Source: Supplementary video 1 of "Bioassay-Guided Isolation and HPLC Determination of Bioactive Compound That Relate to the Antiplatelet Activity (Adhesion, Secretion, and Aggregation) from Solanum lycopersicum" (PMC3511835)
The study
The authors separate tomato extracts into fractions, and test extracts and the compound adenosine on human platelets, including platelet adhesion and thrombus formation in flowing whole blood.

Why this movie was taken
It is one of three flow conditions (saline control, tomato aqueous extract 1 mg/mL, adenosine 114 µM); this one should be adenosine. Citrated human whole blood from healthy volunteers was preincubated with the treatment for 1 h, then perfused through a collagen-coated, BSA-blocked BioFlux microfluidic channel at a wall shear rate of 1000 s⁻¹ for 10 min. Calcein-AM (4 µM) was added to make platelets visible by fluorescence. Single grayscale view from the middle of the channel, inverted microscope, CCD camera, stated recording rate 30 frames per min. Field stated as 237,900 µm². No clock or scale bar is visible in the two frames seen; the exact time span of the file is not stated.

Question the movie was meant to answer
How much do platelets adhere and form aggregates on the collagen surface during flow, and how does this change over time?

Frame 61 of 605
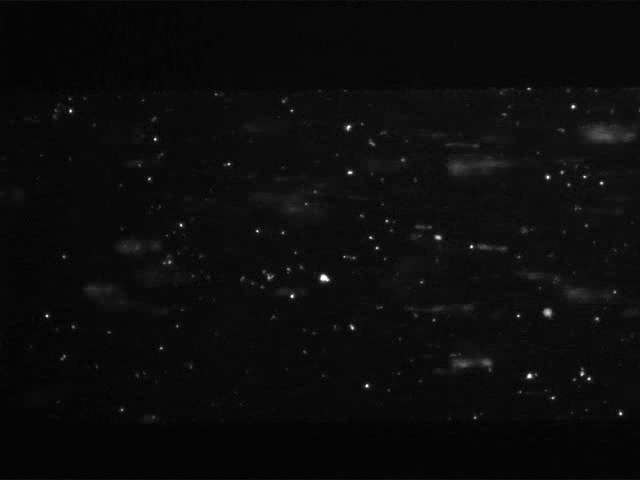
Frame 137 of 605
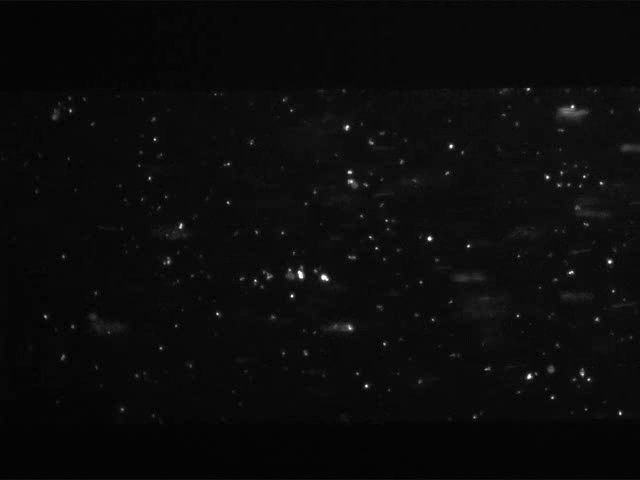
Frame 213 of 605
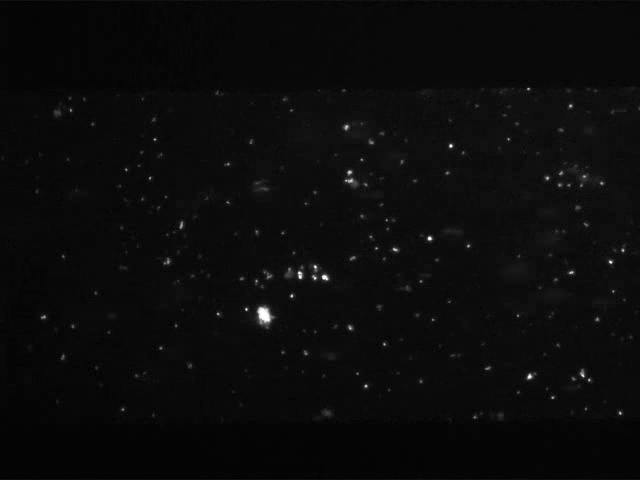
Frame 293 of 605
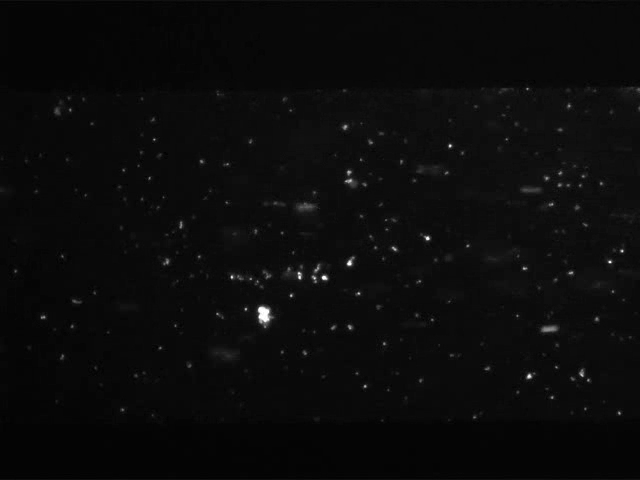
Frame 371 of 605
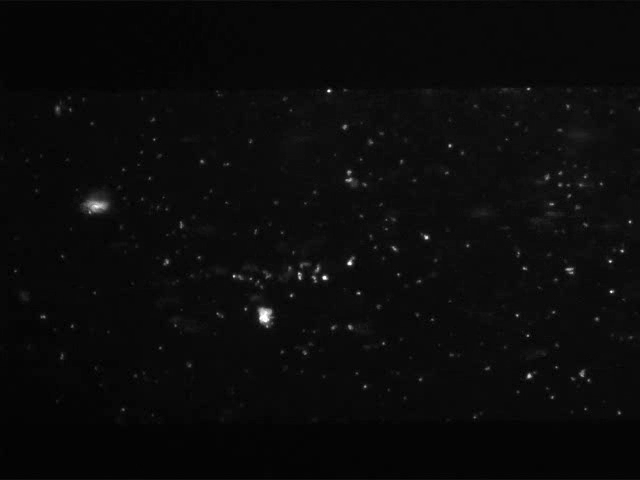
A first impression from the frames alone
Flow may decline progressively, reset near frame 425, then decline again, so the adhesion plateau may partly reflect reduced delivery. Seen: streaks of passing cells are long in the earliest views, shorter around frames 86-155, short around 241-292 and nearly absent around 395-412. They are very long at 429-446, then shorter again by 498-541. The notes treated this mainly as a mid-movie slowdown and recovery, but the sheets look more like a slow sawtooth. Established: at fixed exposure, streak length scales with speed, and platelet delivery to the wall depends on flow. Inference: held cells stop increasing at about frame 137 while flow may already be falling, so the plateau cannot be credited to adenosine alone. Possible causes are a partial clog elsewhere that later cleared, settling of cells at the inlet, or a pressure change.

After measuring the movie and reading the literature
Cells slow, then abruptly speed up, in adenosine movie
In the one movie shown for adenosine, visible blood cells slow several-fold over about seven minutes and then abruptly speed up, so flow was not steady as the study assumes, but a direct test did not show that this caused the low platelet build-up.

The flow assay assumes blood reaches the collagen at a steady 1000/s. In the one adenosine movie available, it does not look steady. But the test of whether this explains the low adhesion came out weak, and the cause cannot be tested here.

At the start, passing cells draw streaks about 70 px longer than wide. This falls to about 20 px by frames 85-125 and about 12 px, near the measuring floor, by 375-403. So the fall is steep early and slow after. In-focus objects at matched distance from the side walls show it in 3 of 3 strips. Exposure cannot alter how far cells move between images, so I measured that as well: from frame 85 it falls from about 230 to 105 px, and 67 of 72 confident pairs move leftward. Before frame 85 this check fails to show the slowing, because fast cells leave the field between images.

At frames 421-425 long streaks return abruptly, before the first stage move at 431. A longer exposure is ruled against: the margin shows no step and 245 held spots became dimmer, to 0.68 of their earlier brightness. That dimming does mean focus or illumination shifted at the same moment, so a change of imaged depth remains a minor rival.

The proposed second slow decline is not established. Streaks drop after the burst and then show no significant trend, though one detector drifts down. The sawtooth is thus one fall and one reset.

In 0 of 2 other movies is there a visible stall and reset; long, often beaded streaks persist in control and extract. This rests on viewing, since automated lengths fail once thrombi fill the control. Bead spacing has no trend in control and shrinks by about a quarter in extract. The least clotted channel has the clearest slowdown, which argues against thrombi in view. A partial clog or pressure fault elsewhere is my inference.

Did low delivery make the plateau? Most held spots appear by frame 81 while streaks shorten. But if delivery were limiting, attachment should rise at the reset. A first count suggested so; with thresholds scaled for brightness, new spots per five images were 5, 4, 1, 2 before and 6, 4, 3, 3 after, no clear rise. Drug action or saturation may suffice, and adenosine reduces adhesion under flow in PMC4231063.

The paper reports no flow check. Fig 3c shows the adenosine blob and late field shifts without comment. Shear-dependent deposition is known (PMC7037340). What is left is a caution about one run, which pressure logs or tracer beads from all three replicates would settle.

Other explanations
1. Longer exposure at reset (about 1%): margin flat, held spots dimmer. Slow exposure change in the first leg (about 3%): displacement after frame 85 also falls.
2. Refocus or floor movement near 421 revealing other depths (about 6%). For: held spots dim to 0.68. Against: slow bright movers vanish and long streaks appear together; left-matched movers drop from 10 of 26 to 3 of 27.
3. Only the tracked population changed, such as more slow clumps near the floor (about 8%). For: depth is not controlled. Against: longest streaks at all depths shorten, 176 to 68 px; no long streaks are seen at 395-417.
4. Thrombi in view narrowing the channel (about 2%): this movie has the least deposit.
5. For the plateau only: adenosine action, site saturation or bleaching without material help from low flow (about 65%). For: attachment did not clearly rise after the reset; adenosine reduces adhesion under flow in PMC4231063.
6. Flow reversal (under 2%): 67 of 72 confident pairs leftward.

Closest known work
Nearest opened: PMC7037340 (passages): platelet deposit on collagen rises with wall shear, 300 to 1700/s. Same: flow affects deposit. Differs: shear set on purpose. Left as new: only that one published drug movie contains an unreported slowdown and reset.
PMC9229591 (opened, passages): red-cell settling in a syringe changes hematocrit and viscosity; no platelets, no stall and reset.
PMC6915499 (opened, passages): review; thrombi gradually obstruct chambers and change flow; here thrombi are few.
PMC4231063 (opened, passages): adenosine 0.5-2 mmol/L reduces adhesion and aggregates in BioFlux 200 at nominal 1000/s; the passages read do not mention a measured flow.
PMC4846989 (abstract only): measures adhesion together with blood viscosity.

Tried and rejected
Median streak length over all objects is nearly flat (5-8 px) because flickering held spots dominate. The apparent 2-3-fold rise in attachment after the reset did not survive brightness-scaled, stricter counting. The second slow decline is not established. Absolute control and extract speeds from bead spacing need an unknown lamp frequency. The top-6 detector is unusable in control, and the longest-streak detector also falls there, 374 to 112-132 px, as thrombi fill the view, so between-movie absence rests on viewing. Interior haze (6-7 grey levels) is too coarse for platelet concentration. Searches found no direct report of a hidden stall in a platelet drug assay, a limited search.

